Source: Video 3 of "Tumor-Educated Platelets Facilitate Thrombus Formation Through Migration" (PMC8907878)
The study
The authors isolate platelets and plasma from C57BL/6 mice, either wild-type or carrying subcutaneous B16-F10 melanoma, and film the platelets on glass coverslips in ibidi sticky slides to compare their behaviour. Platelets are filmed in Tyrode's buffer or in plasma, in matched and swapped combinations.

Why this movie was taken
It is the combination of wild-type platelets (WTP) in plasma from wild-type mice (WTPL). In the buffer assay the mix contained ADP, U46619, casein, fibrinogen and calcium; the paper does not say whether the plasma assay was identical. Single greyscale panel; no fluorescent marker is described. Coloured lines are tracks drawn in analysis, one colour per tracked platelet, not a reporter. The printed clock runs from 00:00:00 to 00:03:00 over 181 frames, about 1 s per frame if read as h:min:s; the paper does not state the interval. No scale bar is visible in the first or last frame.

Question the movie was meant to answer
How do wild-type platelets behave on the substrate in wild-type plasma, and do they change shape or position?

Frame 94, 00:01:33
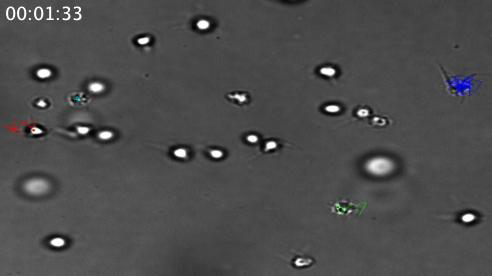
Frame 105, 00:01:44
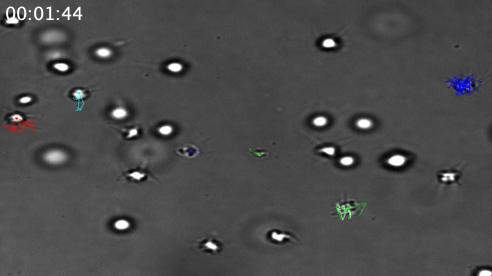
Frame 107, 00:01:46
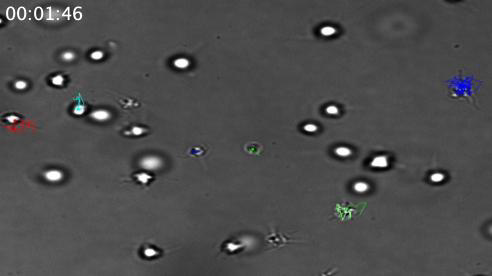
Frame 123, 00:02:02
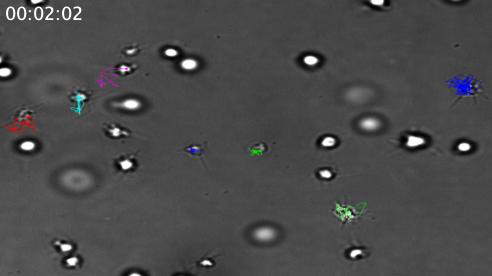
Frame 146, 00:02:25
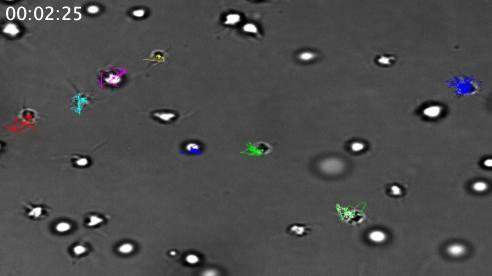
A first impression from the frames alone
Tethers tighten in steps: swing range collapses roughly 40 s after capture, without spreading. Seen: the far-left platelet ranges over about one and a half body widths from 01:12 to 01:48. From about 01:53 it stays at the upper-right edge of its own track and moves only a small fraction of its width to 03:00. The inner left platelet swings up and down by most of a body width until about 01:58, then stays near the upper part of its track from about 02:02. Its upper-right neighbour roams widely until about 02:25, then holds still. In each case the delay from capture or first tracking is very roughly 35-40 s. The first tracked platelet also draws most of its track envelope by about 00:41. The two central platelets do not clearly tighten. The notes describe swings of about a body width up to the end and only suggest extra contacts for the two left cells. Inference: each cell may pass from one flexible tether to a multi-contact hold, an adhesion-maturation step separable from lamellipodial spreading. Established: integrin αIIbβ3 outside-in signalling and actomyosin contractility can reinforce platelet contacts after first binding.

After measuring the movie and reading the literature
Some captured platelets stop swinging and hold still
Three of eight tracked platelets in this movie settled and held nearly still after swinging for about 19 to 39 frames, two of them with statistical support, but the others did not clearly do so and there is no fixed 40-second delay.

No test available here can show why these platelets settle: there is no contact imaging, no integrin or myosin blockade, and my drift measurement failed to run. What can be judged is motion.

Platelets in plasma hang on by thin filopodia and swing. The first reader proposed that several tighten in a step about 40 s after capture. In this movie 3 of 8 tracked cells settle, and 2 of 8 have a significant change in both trackers, borderline after correction for 25 cells.

The far-left platelet is the clear case. Its rms excursion falls from 8.3 to 2.2 px at about frame 112, and lifted, bright views go from 24 of 38 frames to 0 of 68. The fall takes one or two eight-frame windows, so step and ramp cannot be separated. The upper-right neighbour tightens at frame 128, 19 frames after first tracking; at 146-150 its held position shifts while another platelet sits there. The inner left cell falls from 5.8 to 2.2 px near frame 121, but only with frames removed by hand; its blind test is not significant and it began tight.

Several results go against a rule. The first tracked platelet adds 70% more ink after frame 41. The other four cells do not tighten significantly. None of 17 cells in Videos 4-6 repeats it clearly: one passes both trackers at different frames without a lasting fall, two depend on the tracker, and one or two loosen. Delays range from 19 to 39 frames.

The time unit needs correction. The paper's 45 min panel resembles the end of Video 1, where the clock reads 00:04:00, and its plotted plasma speeds cannot be met at 1 s per frame. I infer about 5-11 s per frame, hence minutes rather than 40 s.

Red and cyan rest at the edge of or beyond most of their earlier range (shifts 11.4 and 8.6 px). I infer a new contact caught them there; magenta's final hold, back inside its early range, does not fit. Chance dwelling and neighbour contact remain serious rivals. Large spreading was not seen, but ink makes area measures unreliable.

The source reports incomplete attachment and small-range motion in plasma, without the tightening (Fig. 2). PMC7281675 describes platelets passing from a mobile filopodial phase to immobility. What is left as new is the swing radius over time and the off-centre rest of two cells: a modest new case of known adhesion maturation.

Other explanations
1. Chance dwell within a wide range, picked by eye from 25 tracks: about 30%. For: most cells show nothing, p values are borderline after correction, some cells loosen. Against: red holds 68 usable frames at rms 2.2 after 38 at 8.3.
2. Contact with neighbours or crowding: about 15%. For: the three cells lie near each other, the field fills with time, thin filaments seem to run between cyan and magenta around frames 112-120, magenta shifts under another platelet. Against: central cells do not tighten.
3. Manual tracking or ink misleads: about 5%. Against: the cell image itself stays put in raw tiles. For: dense ink hides the cells late in the movie and may hide motion.
4. Stage drift or a change of flow: about 5%. Against: free cells keep moving and neighbours settle at different frames (112, 121, 128). The direct drift test failed to run.
5. Flattening onto the substrate, including slight spreading: not separable from explanation 1 with this contrast.

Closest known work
Nearest, opened by passages: PMC7281675. Platelets, including platelet-rich plasma on fibrinogen, extend filopodia while mobile, make intermittent 'tapping' adhesions, then become immotile about a minute later; only a fraction spread by lamellipodia. Same: loose filopodial phase, then immobilisation. Left as new: swing radius over time in tracked mouse platelets in plasma, and the off-centre rest position in two cells.
PMC5491521 (opened by passages): bacteria on glass held by multiple reversible tethers, with vibration amplitude lower at higher adhesion force. Same tether logic; differs in organism and nanometre scale.
PMC4776100 (abstract only): platelet filopodial and lamellipodial spreading.
PMC8907878 (source, opened): confined motion in plasma without full attachment.

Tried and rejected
Tests the claim needs but lacks: contact imaging, integrin or myosin blockade, ink-free tracks at a known interval (cannot be run here), and a drift measurement (failed with a software error, a check, and not rerun).
Tracker 1 jumped to passing platelets and was pushed off dense ink. Tracker 2 masks ink but still fails in places (Video 5 yellow before frame 47, whose p=0.002 loosening is rejected as tracking failure; first tracked cell at 169-177). Cyan's bright-frame count (10/33 early, 44/53 late) runs against settling into focus, but ink and passers inflate it, so it is not used. Ink growth is a weak check only. A common 35-40 s delay is rejected: about +39, +34 and +19 frames. Collapse of the first tracked cell by 00:41 is rejected.

